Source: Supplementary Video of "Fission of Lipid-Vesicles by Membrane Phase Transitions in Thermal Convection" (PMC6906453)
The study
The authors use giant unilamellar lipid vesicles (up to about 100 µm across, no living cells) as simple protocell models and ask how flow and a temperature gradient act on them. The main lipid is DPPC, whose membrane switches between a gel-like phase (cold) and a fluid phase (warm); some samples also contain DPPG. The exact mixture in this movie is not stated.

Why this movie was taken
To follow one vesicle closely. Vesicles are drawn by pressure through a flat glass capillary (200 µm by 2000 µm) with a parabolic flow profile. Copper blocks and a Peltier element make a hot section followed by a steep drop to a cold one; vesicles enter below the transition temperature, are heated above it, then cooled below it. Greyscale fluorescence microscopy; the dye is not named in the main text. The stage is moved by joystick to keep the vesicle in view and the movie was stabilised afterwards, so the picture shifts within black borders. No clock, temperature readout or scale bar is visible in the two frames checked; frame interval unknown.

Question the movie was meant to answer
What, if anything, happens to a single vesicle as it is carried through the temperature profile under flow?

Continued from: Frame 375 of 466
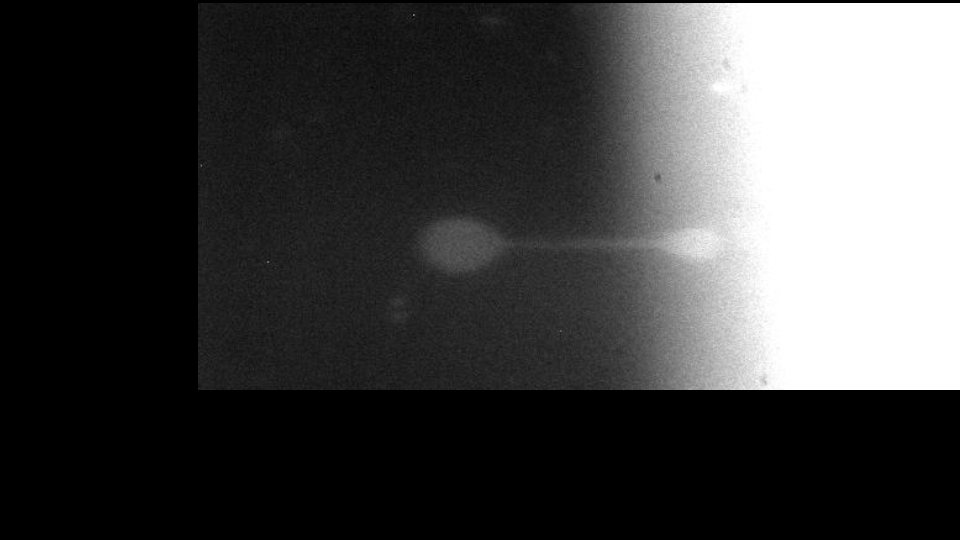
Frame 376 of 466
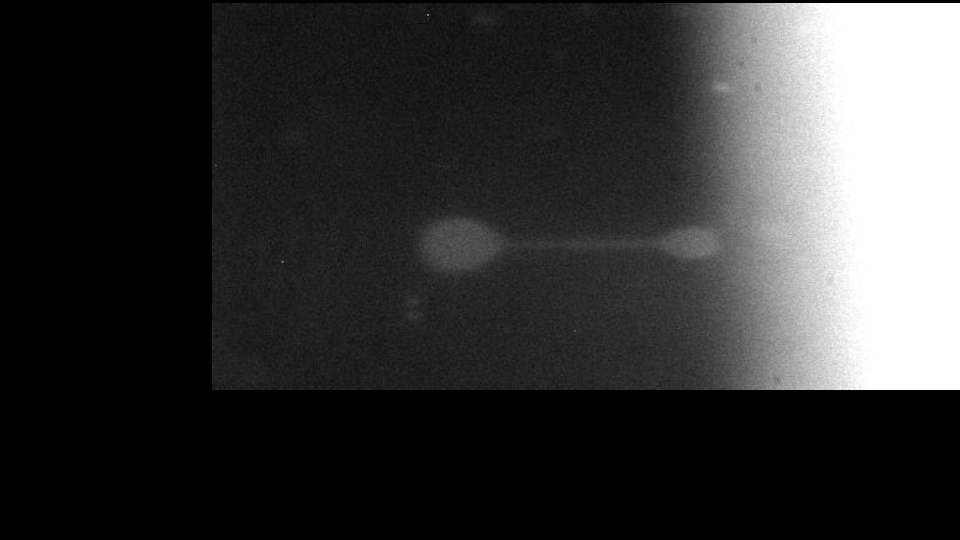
The vesicle has now cleared the glare almost completely, as one connected dumbbell with no sign of division or rupture. Both lobes and the tether keep their dimensions to within a few percent, and the straight, unbeaded tether still flares into the small lobe's tapered shoulder. Any shrinkage or stiffening on cooling is therefore not yet detectable. A fluid bilayer could barely remodel in one frame at the earlier drawing-out rate, so the constant shape does not show that the membrane has gelled.

The small lobe dims sharply to nearly the broad lobe's brightness as it leaves the strip, without shrinking noticeably. This supports a local optical effect rather than dye gained and then lost. A small neighbouring vesicle or lipid particle also dims while keeping its position relative to the dumbbell, so both are probably being carried at nearly the same speed. With both lobes now in similar light, later shape changes should be easier to attribute to the membrane.

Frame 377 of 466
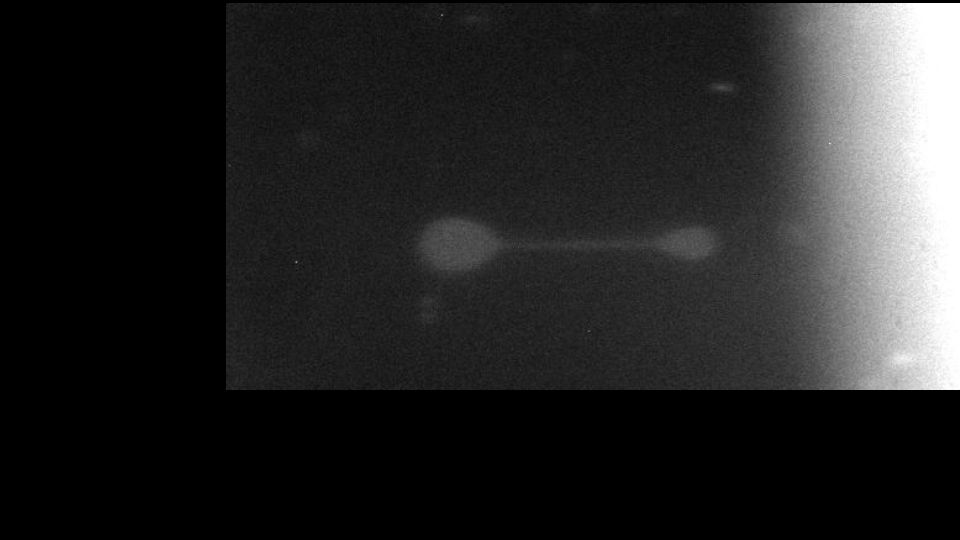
The vesicle is now fully out of the bright strip and still a single body, two lobes joined by a straight tether. Its overall length, both lobes and the tether match the previous frame to within about a percent or two, so no wrinkling, beading, retraction or division accompanies this step. During the same frame it moves past the strip's edge by roughly a quarter of its own length. Transport is therefore still much faster than any membrane remodelling seen so far, and the constant outline cannot show whether the bilayer has gelled.

Both lobes now have nearly equal brightness, which further supports local light rather than dye gain. The small neighbour trailing alongside dims and keeps pace, while another small vesicle or lipid particle becomes visible within the fading glow, so several bodies are being carried through together.

The faint pair of spots beside the broad lobe slips back by about 5% of the vesicle's length in this frame, as it has since it appeared. Set against the strip's edge, that makes it roughly four-fifths as fast as the vesicle. It is therefore probably slow, defocused vesicles or lipid nearer a wall, not daughter vesicles.

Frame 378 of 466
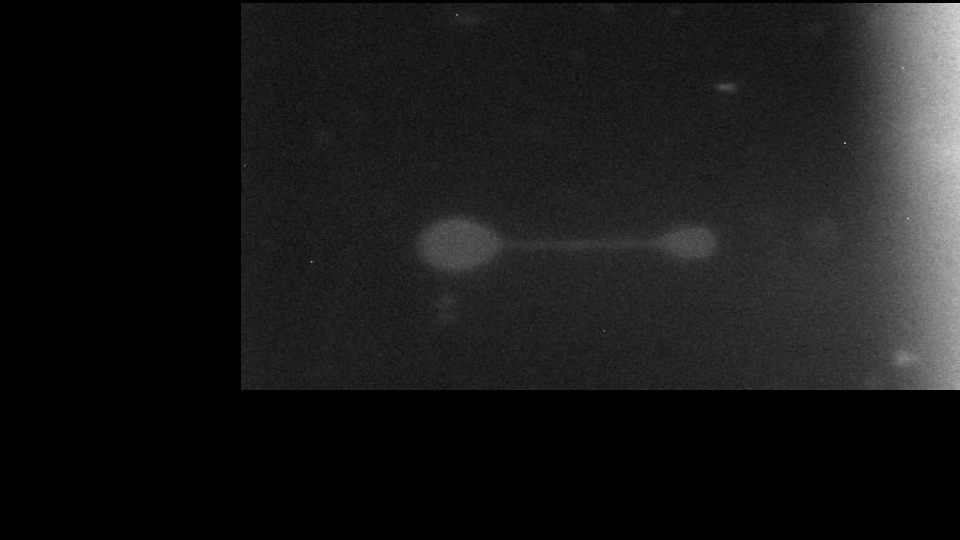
The vesicle remains a connected dumbbell, with both lobes, the tether and the overall length unchanged within measurement error. It shows no cooling-related shrinkage, beading or retraction, but one frame is too short to tell a gelled membrane from a fluid one that has not had time to respond.

The surrounding flow is more informative. The strip's edge falls behind by nearly a third of the vesicle's length, while the two small neighbours, one on each side, lag by only about 1%. These bodies therefore travel within a few percent of the vesicle's speed. In a parabolic profile, such small differences would fit positions near the fast midplane, where shear is weakest. Stretching may thus be gentle here, which would help explain the stalled elongation without requiring gel formation, although matching depths away from the midplane would look similar.

The neighbour still in the glow dims as it leaves, again favouring local light. A faint, diffuse patch behind the small lobe was already detectable, so it is not evidence of newly shed membrane.

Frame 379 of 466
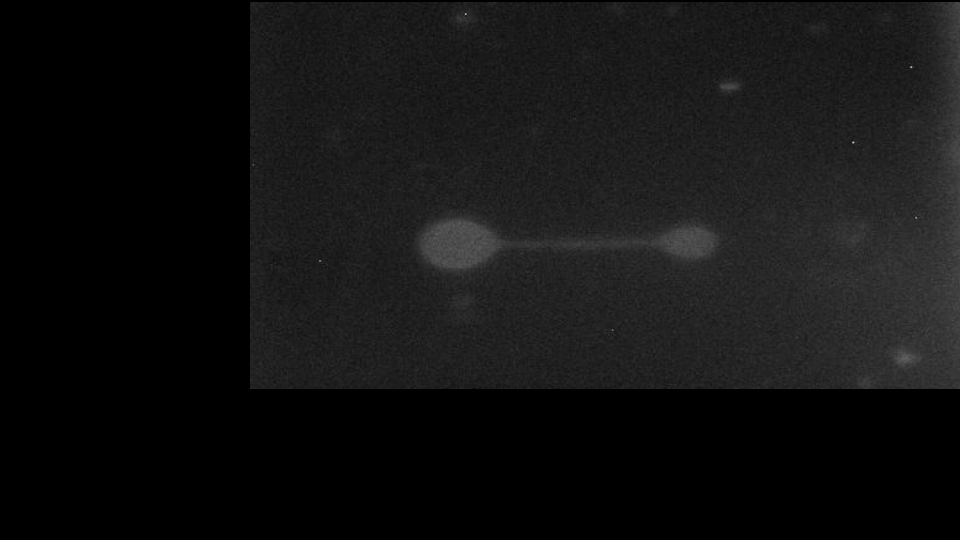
The vesicle is still carried forward as an intact dumbbell. Both lobes and the tether hold their lengths to within a few percent, with no sign of cooling-driven shrinkage, beading or retraction. The strip's edge falls back by roughly a quarter of the vesicle's length in this single frame, so the bilayer has again had little time to respond, whatever its phase.

The faint patch behind the small lobe lags by almost a tenth of the vesicle's length, while the two sharper neighbours lag by only about 1%. It is therefore probably a defocused vesicle moving at roughly two-thirds of the tracked vesicle's speed, nearer a wall. That supports the dumbbell riding in the faster, lower-shear part of the parabolic flow.

The paired spots beside the broad lobe fade and slip back by about 6% of the vesicle's length, farther than the camera's fixed specks shift. This fits slow, defocused material at a depth between the walls and the vesicle, and nothing connects them to it.

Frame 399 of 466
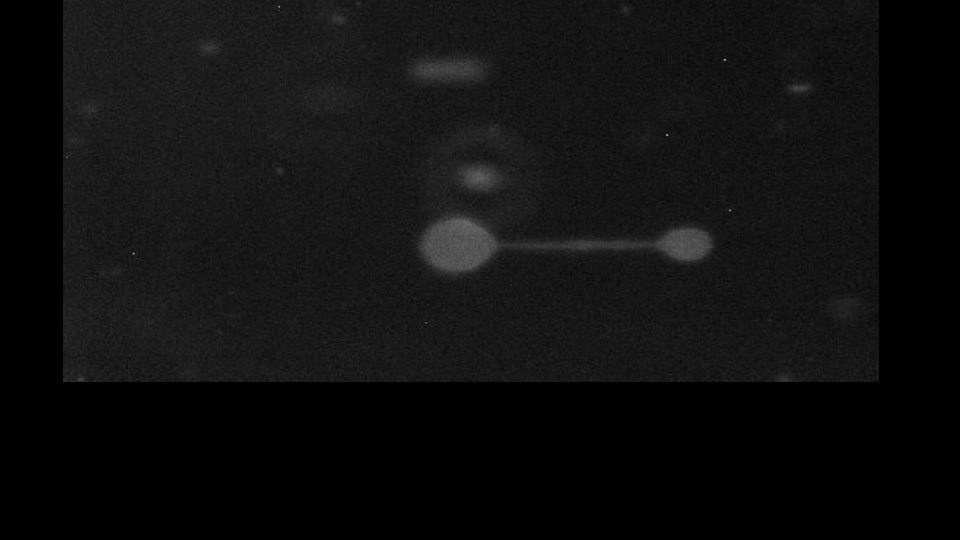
The vesicle remains a connected dumbbell, but both lobes are rounding slightly. The broad lobe becomes about 5% shorter and a little wider, most of it by frame 386 and maintained afterwards. The small lobe also shortens, while the whole vesicle loses about 2%. Fading glow could trim the ends, but should not widen the broad lobe. Weaker stretching or rising tension as cooling removes spare area could explain this; so small a change does not demonstrate gel formation.

The tether does not shorten or break, but it is no longer even. By about frame 394 its middle is clearly brighter than either end, nearly twice as bright as next to the broad lobe, and it stays so. This is probably a slight swelling where fluid is collecting, the first hint that the tube is becoming unstable. Better focus and a darker background also raise its contrast, but would not favour one fixed spot.

The paired spots slip steadily back past the small lobe while the camera specks move the opposite way, so they are slow, defocused vesicles or lipid. The vesicle also overtakes a ringed, defocused body and a rod-like one, neither of which was shed from it. The sharper neighbour lags only about 1% of its length per frame, still favouring a fast, low-shear position.

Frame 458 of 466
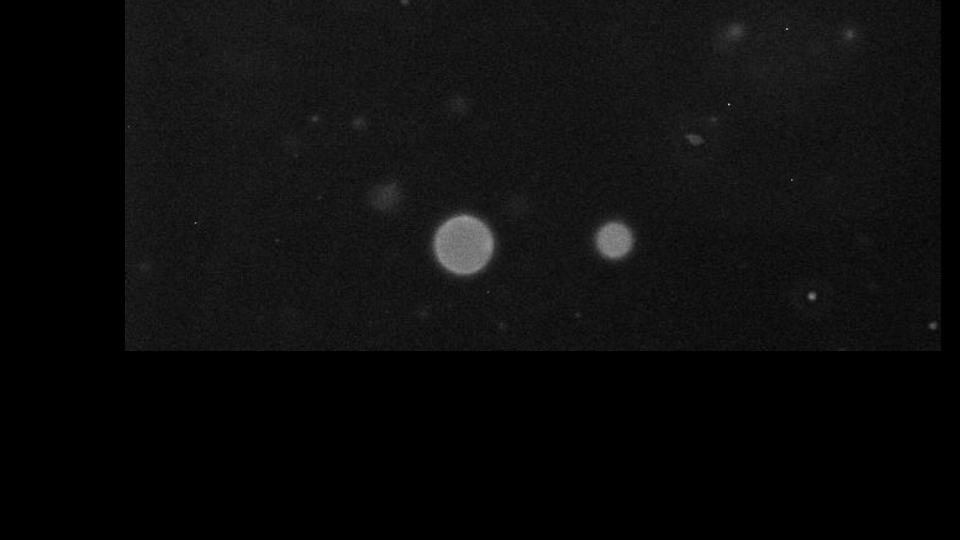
The vesicle has divided into two, most likely because cooling took back its spare membrane. From about frame 400 its lobes round up and draw together, and by frame 411 it has shortened by some 40%. The tether breaks up into a string of beads, four at frame 403, two at 405 and one by 408. They move toward the larger lobe and merge into it, probably because pressure is lower in the larger lobe at equal tension. The last bead has no visible link to the smaller lobe by about frame 411 and joins the larger one by 416, so no third vesicle is left. An abrupt rise in tension is known to make bulges on membrane tubules (PMC11900186), so this beading fits rising tension.

Taken as round in cross-section, the vesicle has lost roughly a fifth of its membrane area relative to its volume, about what tighter chain packing would remove; the blurred tether makes this rough. A rod-like neighbour shortens by almost half over the same stretch, looking round only briefly near frame 418 as it probably turns, which favours cooling over something peculiar to this vesicle. Such rapid retraction means the bilayer was still mobile at frame 399.

The centres keep closing slightly until about frame 419, so a thread below optical resolution may have lasted that long. They then drift steadily apart by about a third while the spheres keep their sizes, as expected for independent bodies. The cut itself is not resolved, and smooth outlines do not tell whether the membranes have since gelled.

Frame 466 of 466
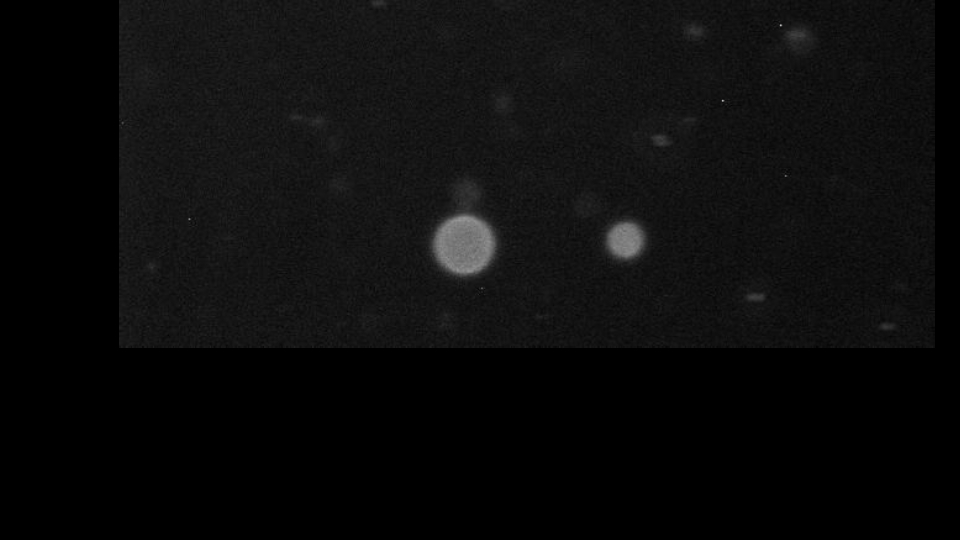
The two daughter vesicles continue to behave as separate, stable bodies. Their centres drift another 7 to 8% apart at a nearly constant rate, the smaller falling behind, while both stay round and keep their diameters within measurement error. A tether under tension should leave a point or a lean toward its partner, and none is visible, though an extremely thin link still cannot be excluded.

Slow, defocused bodies slip backward, probably nearer a wall, while several sharper small bodies now pull ahead. The spheres are therefore probably not in the fastest part of the flow, as I had suggested for the dumbbell. The defocused body drawing level with the larger sphere is a passing neighbour, not a new bud.

In the last frame the small bodies smear along the flow in a single step: motion, not renewed stretching.

The movie thus ends with division without visible bursting. Round outlines fit taut membranes after area loss, but the phase remains unproven.

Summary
This protocell has no division machinery: membrane area, trapped volume, bilayer stiffness and flow set its shape. During frames 1–119 it tumbled as a dented, creased body, probably stiff gel. Over about frames 120–140 it smoothed and stretched, reaching almost three times its original length by 178, most likely because the bilayer melted. Thermal expansion probably added to area already stored in its dents. By frame 237 it was an uneven dumbbell; by 296 its neck was a tube, and by 355 a long, thin tether. Flow probably drove this shaping. Saturation hid the vesicle around frames 369–371, but it emerged still connected by 375–377. At frame 399 it was slightly rounder and its tether had begun to swell midway, but it was undivided. The lobes then pulled together within about ten frames while the tether broke into a string of beads. The beads ran into the larger lobe, and two spheres remained from about 416. They drifted apart and stayed round through 466. Cooling probably removed spare area and raised tension enough to cut the tether. The frame interval is unknown.

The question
The movie clearly answers what happens to this vesicle: it elongates, becomes a tethered dumbbell and divides unequally without visible bursting. Frames 178–355 show the elongation and tether, 375–399 the intact connection after the bright strip, 403–416 the beading and loss of the tether, and 419–466 two separately drifting spheres. An unresolved link cannot be strictly excluded, and the cut itself is not resolved.

It answers why only partly. Softening, stretching and later contraction fit heating, shear and cooling, and a rod-like neighbour shortened by almost half at the same time. However, there is no temperature readout, membrane-phase marker or no-flow control. One vesicle also cannot show how often division occurs.

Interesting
1. The dents may have paid for division. From rough outlines, the tethered dumbbell at frame 399 has about 50% more area than one sphere of its volume, and the two final spheres about 20% more. Contraction therefore removed roughly a fifth of the area, about what gel packing could take back. If the spheres gelled without gaining membrane, the starting vesicle already held that last excess. Moderate confidence; test by varying osmotic deflation and measuring area and volume in three dimensions.

2. The tether stayed unbeaded through much of the movie, swelled midway just before retraction, then pearled into about four beads that merged and drained into the larger lobe. Rising tension probably triggered a pearling instability, and the larger lobe, with its lower pressure, took in the beads instead of leaving a third vesicle. Good confidence in the beading and its direction, moderate in the cause; test with controlled aspiration of tethered vesicles at fixed temperature.

3. Division was unequal: the daughters' diameters differ about 1.65-fold, so their volumes differ roughly four- to fivefold. The asymmetry was already present in the tailed body at frame 178, so early shear or membrane heterogeneity may set it. Good confidence in the size difference, low in its cause. Test many vesicles across flow rates and compositions, with lumen and phase-sensitive dyes to follow content sharing.

